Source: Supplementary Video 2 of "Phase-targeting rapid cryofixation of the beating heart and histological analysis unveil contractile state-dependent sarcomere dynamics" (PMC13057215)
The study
The authors rapidly freeze Langendorff-perfused hearts from male Wistar rats at chosen moments of the beat, or during ventricular fibrillation (VF), and examine sarcomere arrangement in heart muscle cells just under the outer surface of the left ventricle.

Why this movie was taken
It is live imaging, without freezing, to accompany the frozen-heart data. Hearts were loaded with the calcium indicator fluo4 (shown in blue; brighter means more calcium) and treated with blebbistatin to suppress motion. The subepicardial myocardium was filmed by spinning-disc confocal microscopy at 100 frames/s (displayed at 50 frames/s). Each pixel's minimum over the recording was subtracted, so brightness shows change above that minimum. Left, (A): regular heartbeat. Right, (B): VF. Under each image is that heart's ECG, with a moving dashed blue line that appears to mark the current time. Scale bars 50 µm (images) and 1 s (ECG).

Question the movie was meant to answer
How does calcium vary over time and space, within and among heart muscle cells, in each of the two rhythms?

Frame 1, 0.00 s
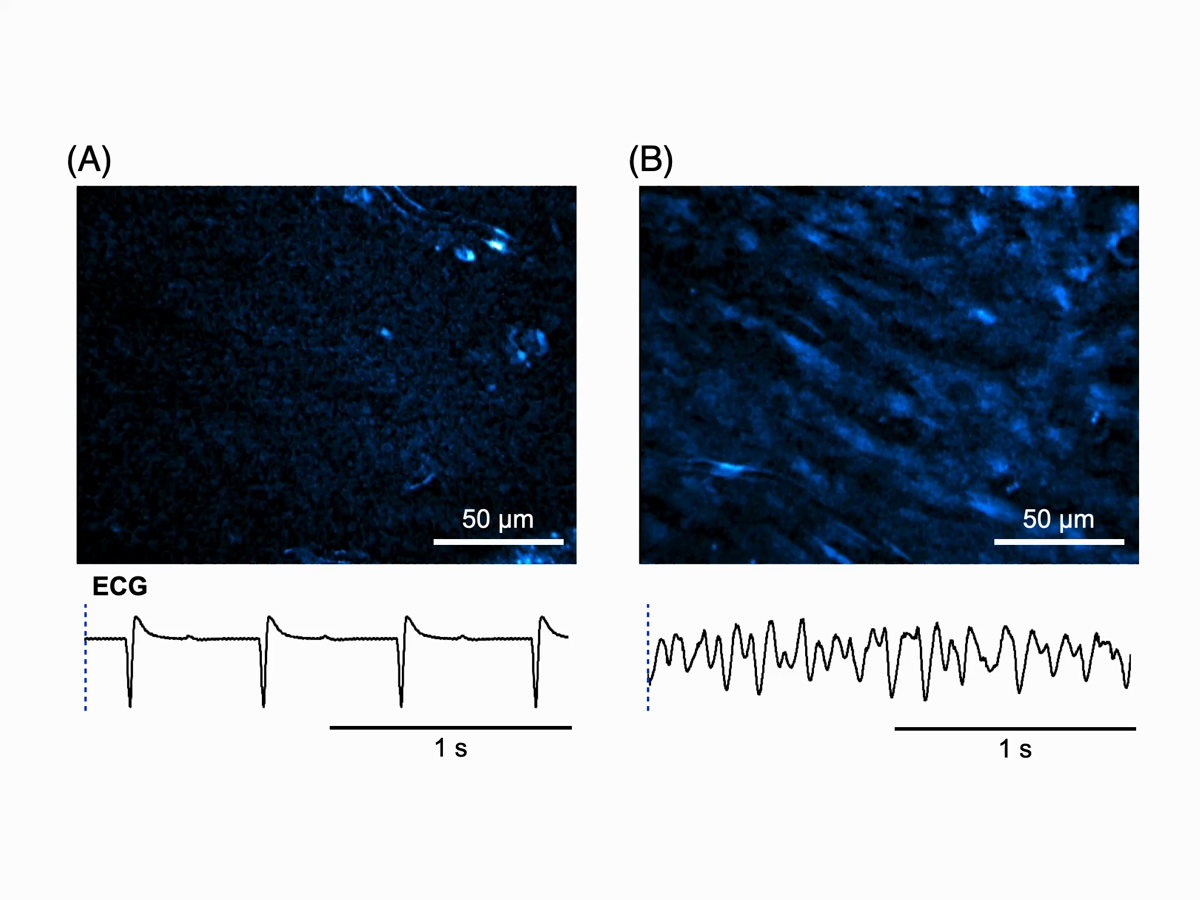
These are ventricular myocytes just beneath the outer surface of two perfused rat hearts, rod-shaped cells packed side by side and joined by gap junctions. Normally, an action potential opens L-type calcium channels, and the small influx triggers ryanodine receptors to release much more calcium from the sarcoplasmic reticulum. Calcium binding to troponin then permits contraction, until SERCA and sodium-calcium exchange clear it. Blebbistatin blocks myosin downstream of this, so fluo4 can report the calcium cycle with little movement. The experiment asks whether that cycle stays synchronized within and among cells when electrical activation becomes disorganized.

The regularly beating heart is in diastole: its ECG cursor lies on the flat baseline before the first QRS, and almost all its myocytes sit near their minimum calcium. The few bright spots and thin lines are probably non-myocyte structures or edges shifted by residual motion. QRS complexes recur about every 0.56 s, roughly 107 per minute.

The fibrillating myocytes are dim too, but less uniformly. Their ECG oscillates without discrete QRS complexes, and elongated cells somewhat above their minimum lie beside dimmer ones. This could mean cells at different calcium phases, or simply uneven dye loading or depth; one frame cannot tell these apart. Minimum subtraction also prevents comparing absolute calcium between hearts.

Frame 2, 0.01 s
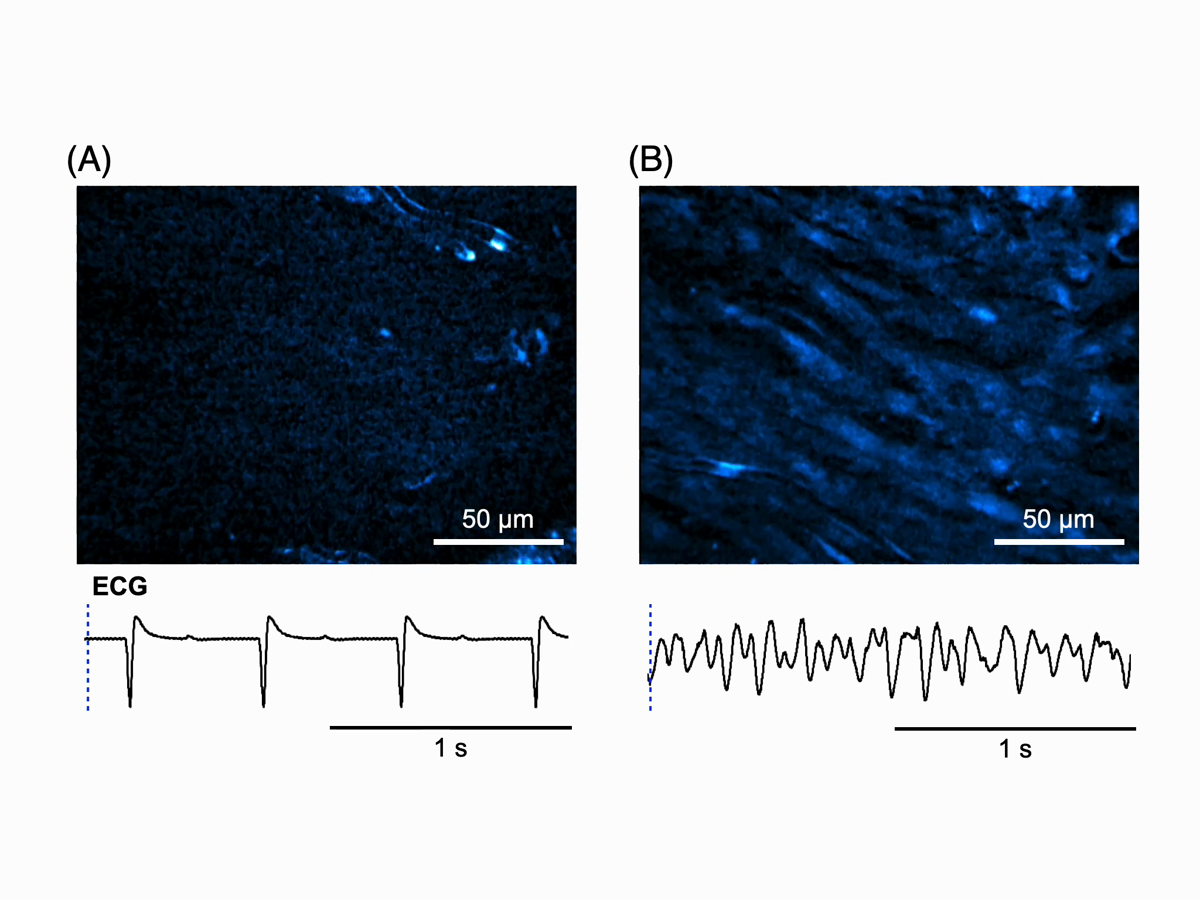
The regularly beating heart is still in diastole: its ECG cursor has not reached the first QRS and its myocytes stay near their minimum. With no ventricular action potential yet, there is no trigger for a synchronized calcium release.

In the fibrillating heart, calcium hardly changes. The same elongated bright patches persist beside dim neighbours, while a few, mostly small, areas change in different directions, and the average over the field stays level. No rise or fall is shared across the field, and no travelling front can be traced. The ECG deflections come roughly every 0.075 s, about 13-14 per second, so 10 ms covers only about a seventh of a cycle. Release can rise that quickly, but reuptake by SERCA usually takes many tens of milliseconds, so the lasting patches fit slow clearance, or fixed differences in brightness between cells. The small changes could equally be residual motion or noise.

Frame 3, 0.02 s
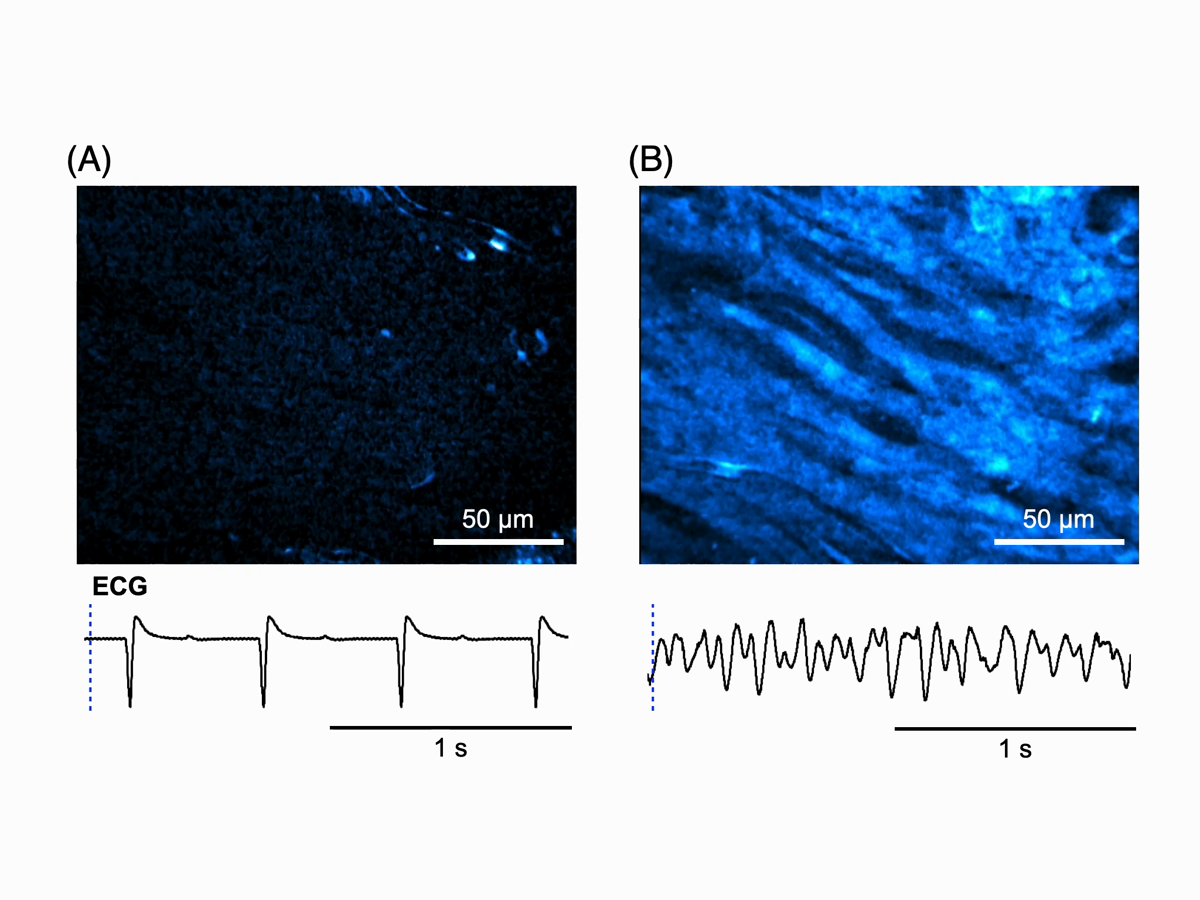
In the fibrillating heart, most myocytes in the field have now raised their calcium together. Fluo4 brightens strongly within one 10 ms step, along whole cell lengths and across neighbouring cells. Such speed fits action potentials triggering sarcoplasmic reticulum release, and is far too fast for a calcium wave diffusing from cell to cell, which typically travels at about 100 µm/s. An electrical wavefront, even slowed in VF, would probably cross this roughly 190 µm field in a millisecond or two, so this frame rate could not resolve its direction.

The rise is uneven: upper-right tissue is brightest, while some elongated strips stay dim. Those could be myocytes with weak or delayed release, poorly loaded cells, or non-myocyte spaces.

This weakens my earlier reading of the patches as cells out of phase: locally, VF can still activate many neighbours nearly together. The regularly beating heart remains in diastole, before its first QRS.

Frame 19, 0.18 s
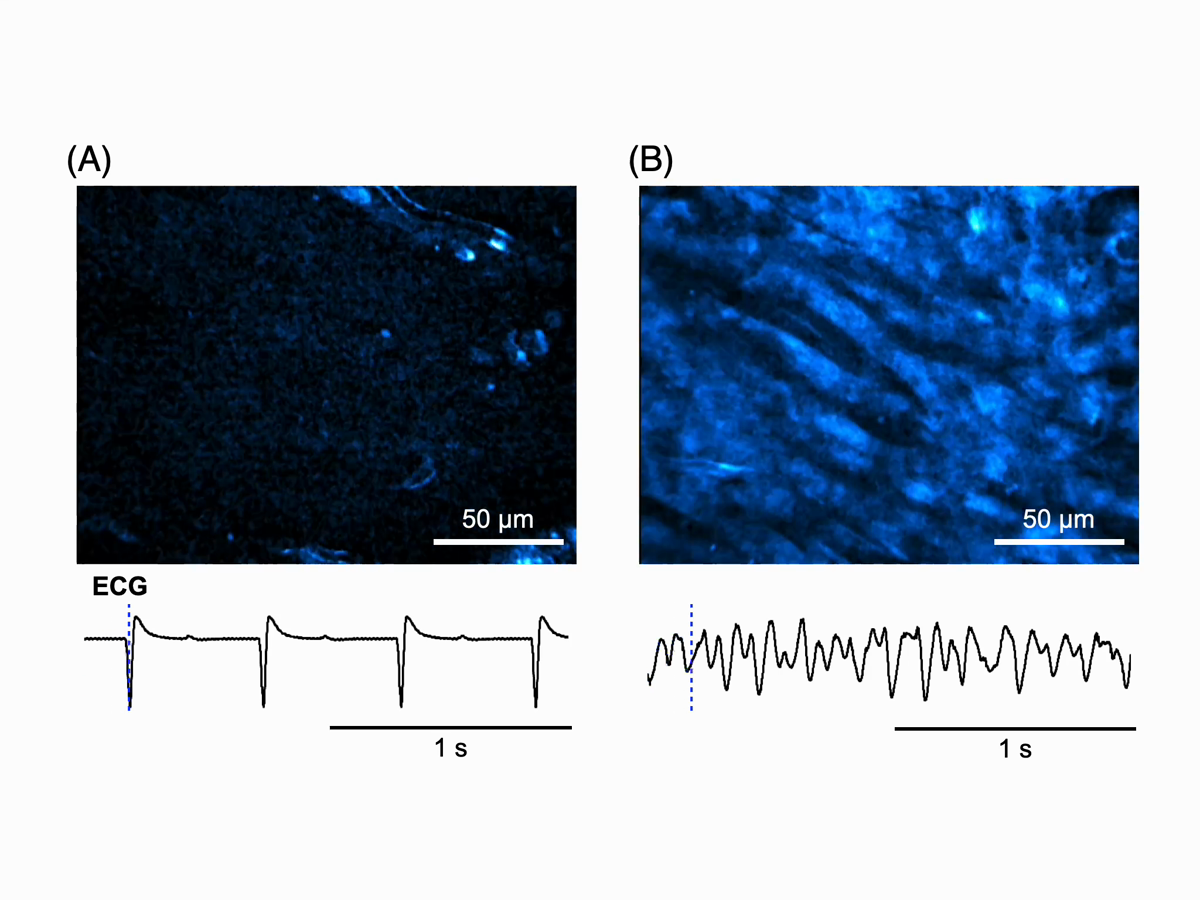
The fibrillating myocytes complete one calcium transient and fire a second, weaker one. Fluo4 peaks near 0.03-0.04 s, falls in nearly all cells together, pauses briefly near 0.09 s, and is lowest near 0.14 s. It rises again by 0.16 s, peaks near 0.17 s and is already slipping at 0.18 s. SERCA, with a smaller contribution from sodium-calcium exchange, probably drives the fall, and a new action potential the rise. The upstrokes are about 0.14 s apart, but an ECG deflection also falls near 0.09 s, just where the decline pauses. One activation in between may therefore have released almost no calcium, and the electrical rate could be twice the visible calcium rate. These neighbours do share a low-calcium phase.

The second rise is about half the first. It still involves nearly the whole field, but is relatively weakest in the upper-right tissue that was brightest before. Ryanodine receptors, calcium current or the sarcoplasmic reticulum may not have recovered fully. Several strips stay dim through both rises, favouring poorly loaded cells or non-myocyte spaces over delayed release.

The whole tissue also shifts by about 6 µm after the first peak and then returns, suggesting that some contraction survives blebbistatin.

The regularly beating heart has just reached its first QRS, but its myocytes remain near diastolic calcium, as expected if local activation or release follows slightly later.

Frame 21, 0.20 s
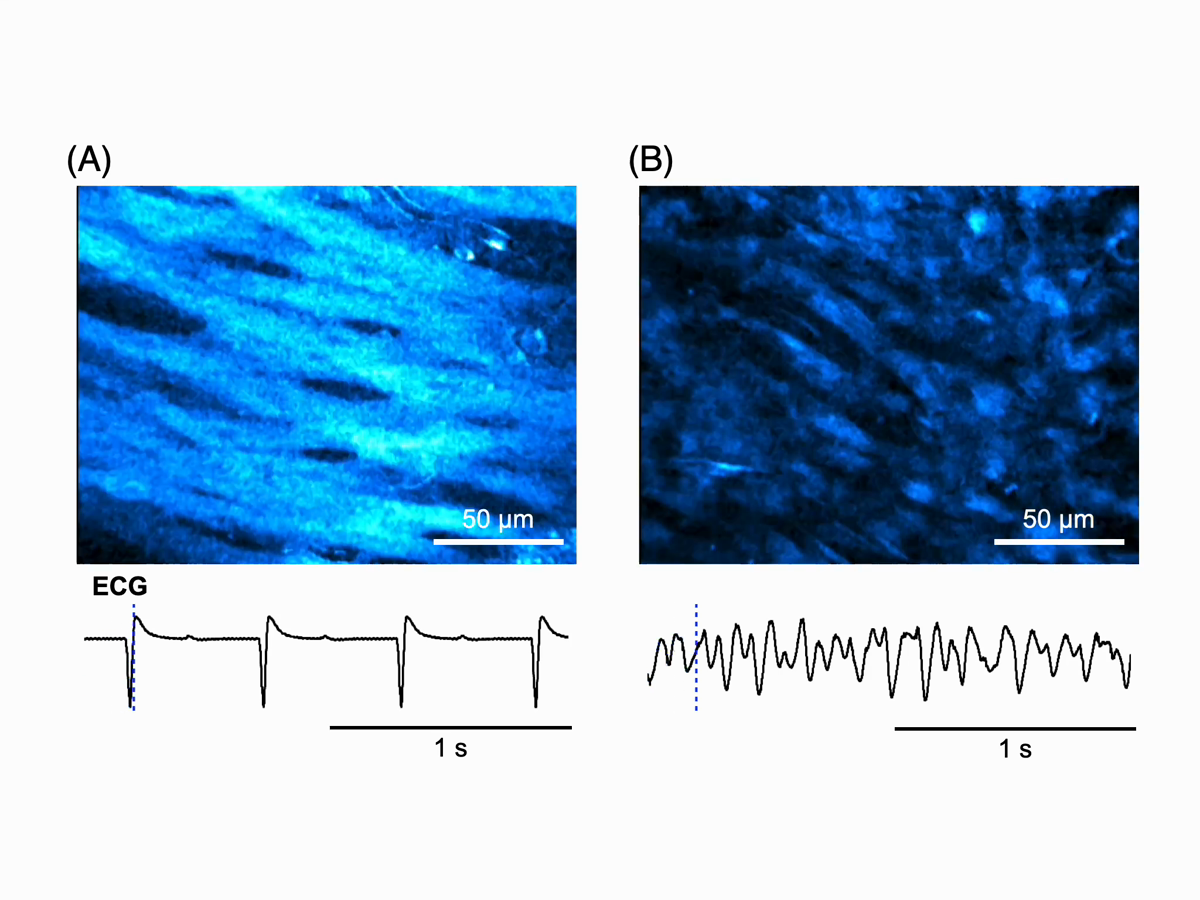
The regularly beating heart now fires its first calcium transient, and its myocytes do so almost in unison. Fluo4 rises weakly across nearly the whole field 10 ms after the QRS trough and strongly by 20 ms, along whole cell lengths with no visible front. This fits an action potential crossing the field within a frame and triggering ryanodine receptor clusters throughout each cell. Dark spindles remain among the bright cells. The smaller ones could be nuclei, where calcium typically rises later, and the larger ones are probably vessels, interstitial gaps or poorly loaded cells.

In the fibrillating heart, calcium is falling across most of the field, leaving patchy brighter cells. Its second release stayed weaker than the first and ended early. Incomplete recovery of ryanodine receptors, calcium current or sarcoplasmic reticulum load would explain this, though the frames cannot separate them.

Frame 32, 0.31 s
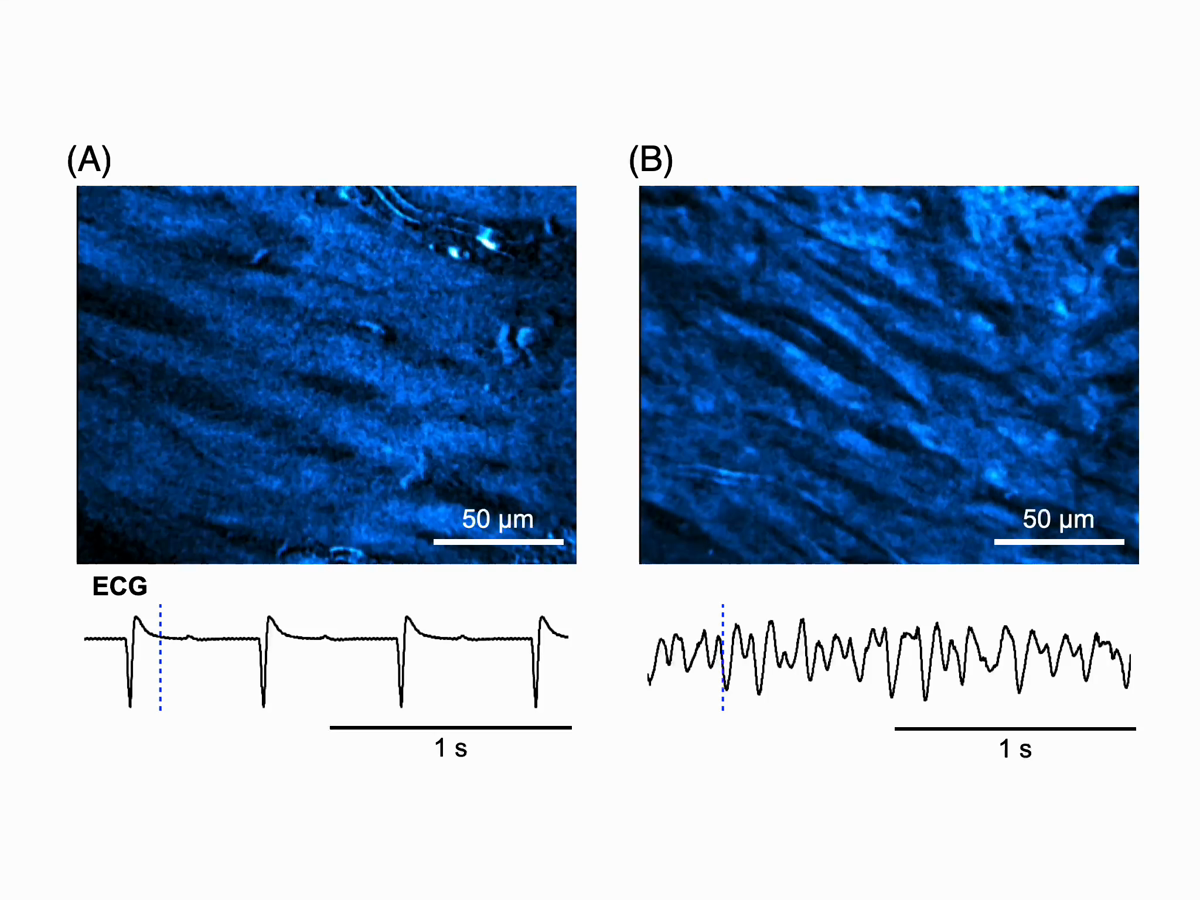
The regularly beating heart is clearing calcium from its single, shared transient. Fluo4 is highest at about 0.21 s, then declines smoothly in almost all myocytes together, halving in about 70 ms. Roughly a third of the rise remains at 0.31 s although the T wave is ending. Release took about 20 ms, but removal takes far longer, as expected for SERCA pumping, helped by sodium-calcium exchange. The central dark spindle stays dim throughout, so it shows no obvious delayed nuclear rise. The tissue shifts by 2-3 µm, mainly along the cells and furthest about 80 ms after the calcium peak, so the sharpening curved edges probably reflect small residual contraction.

The fibrillating myocytes release calcium twice in the same interval, about 0.07 s apart. Calcium is low at 0.21 s and rises by 0.24 s, reaching its highest level in the upper-right tissue. It partly falls, then rises slightly near 0.30 s, mainly in the upper-left tissue and little in the lower right. The spacing matches the ECG deflections, about 14 per second, so each deflection can bring a release here. Each rise is smaller than the first of the recording, and the last begins before clearance finishes, fitting reactivation during incomplete recovery. At 0.22 s one end of the cells' axis has completed about half its rise and the other about a quarter. This is a larger difference than in the regular heart's upstroke, so a wave may be taking a few milliseconds to cross.

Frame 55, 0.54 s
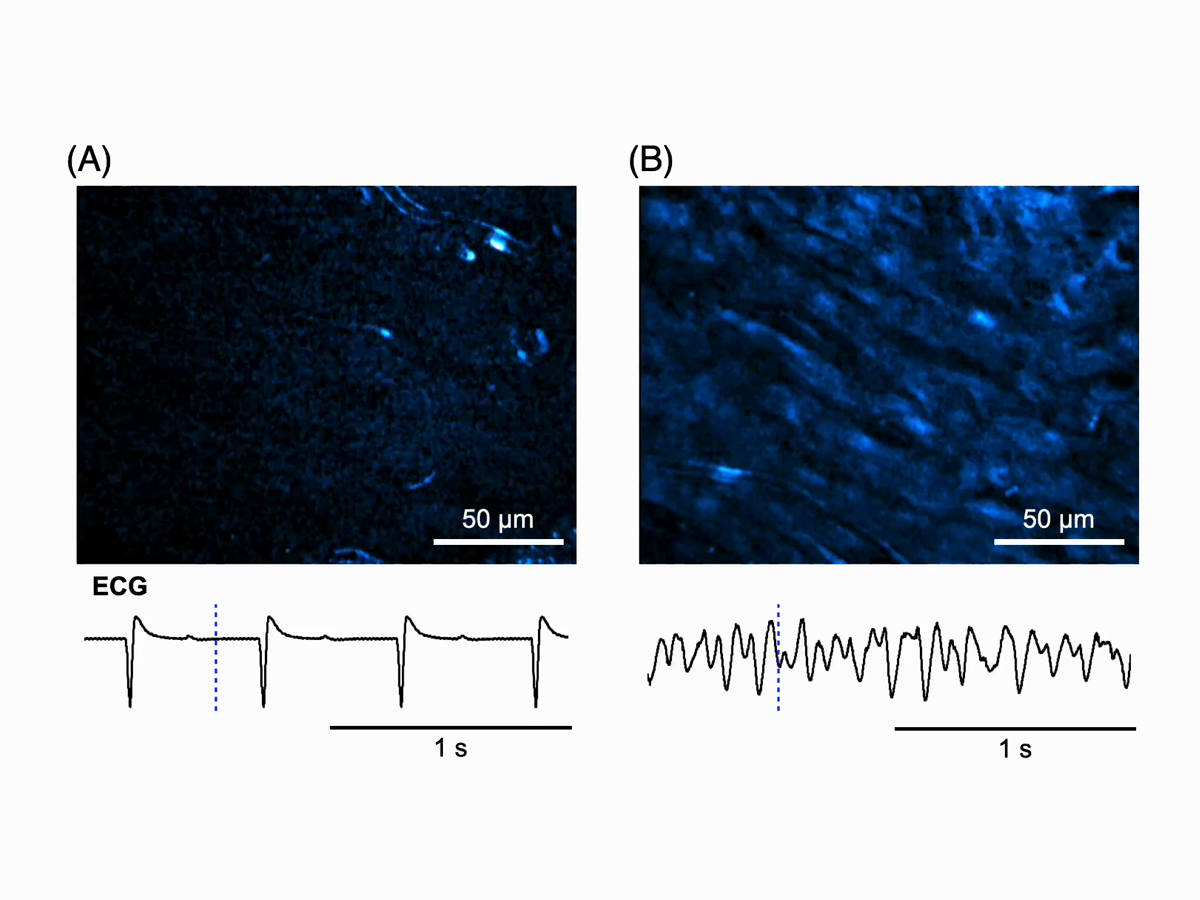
The regularly beating heart finishes clearing its calcium and rests. Fluo4 falls smoothly across the myocytes, reaches near-baseline by about 0.50 s and stays there at 0.54 s. The transient therefore outlasts the T wave and most electrical recovery. The small ECG bump near 0.42 s, possibly atrial, triggers no calcium rise here.

The fibrillating myocytes get no comparable rest. Calcium dips at 0.35 s, rises modestly at 0.36-0.37 s, falls by 0.42 s, then rises strongly along whole cell lengths at 0.43-0.45 s, to its highest level in the upper-right tissue. A slight third rise near 0.50 s interrupts the decline, and calcium is lower but uneven at 0.54 s. These upstrokes again come about 0.07 s apart, so activation seems nearly regular while release size varies. The modest release looks blotchy, yet once tissue movement is allowed for, calcium rises over about 95% of the field, so whole groups of cells probably released less rather than only parts of cells. A modest, then strong, then very small release resembles calcium alternans. Sparing sarcoplasmic reticulum stores, or leaving ryanodine receptors less refractory, could strengthen the next release.

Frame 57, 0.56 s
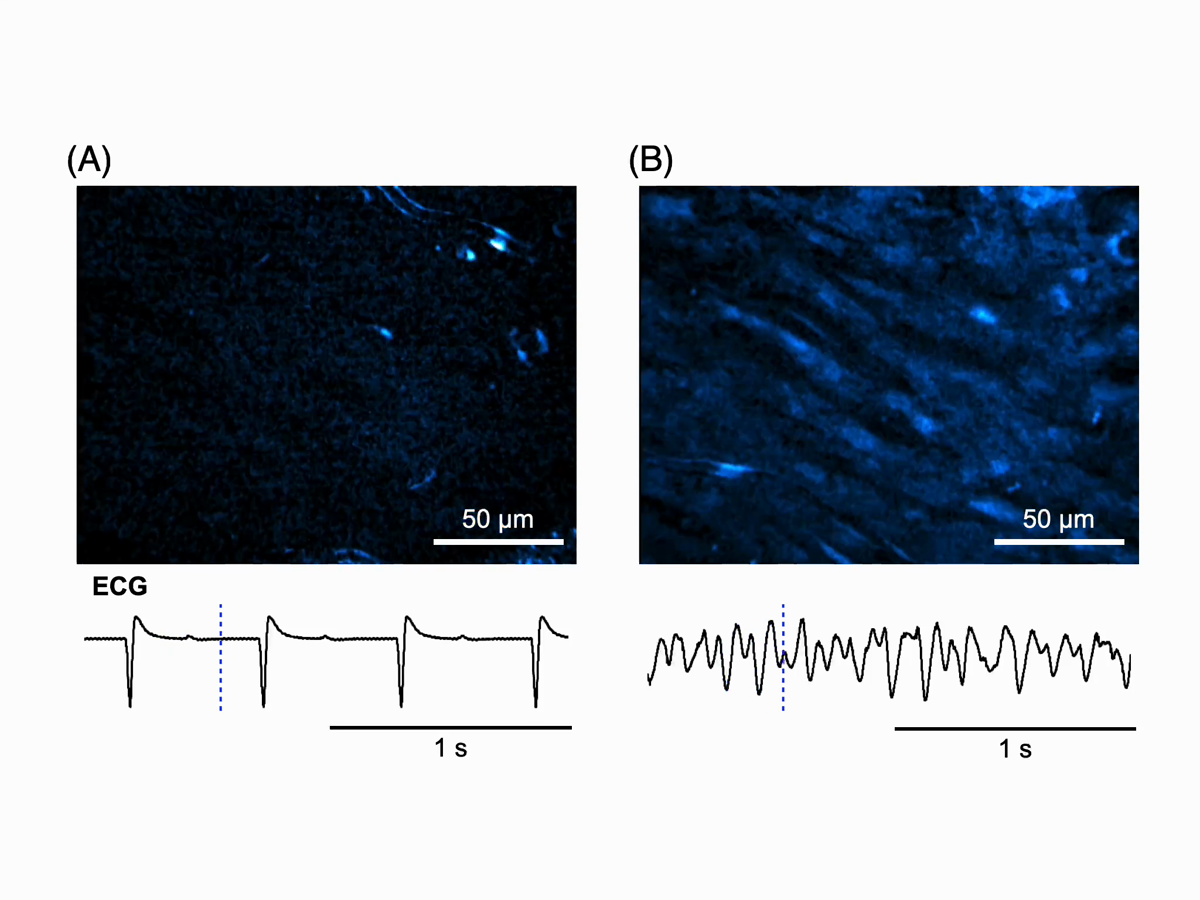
The fibrillating myocytes finish a decline and reach a shared low. Fluo4 falls across most of the field to its lowest at 0.55 s, then recovers slightly by 0.56 s, filling in long cell bodies, including the middle of the tissue, where dark gaps had separated bright patches. SERCA probably drives the fall. The renewed rise could be the onset of a fresh release, since about 0.06 s has passed since the slight rise near 0.50 s and about 0.13 s since the strong upstroke near 0.43 s. It is small, however, and the tissue is moving back by about 1 µm per frame at this moment, so movement could also explain it.

Several compact bright spots barely dim while the surrounding cells fall. They could be nuclei, where calcium decays more slowly in isolated rat ventricular myocytes (PMC6373492), or non-myocyte cells.

The regularly beating heart stays in diastole, about 0.18 s before its next QRS, with its myocytes at minimum calcium.

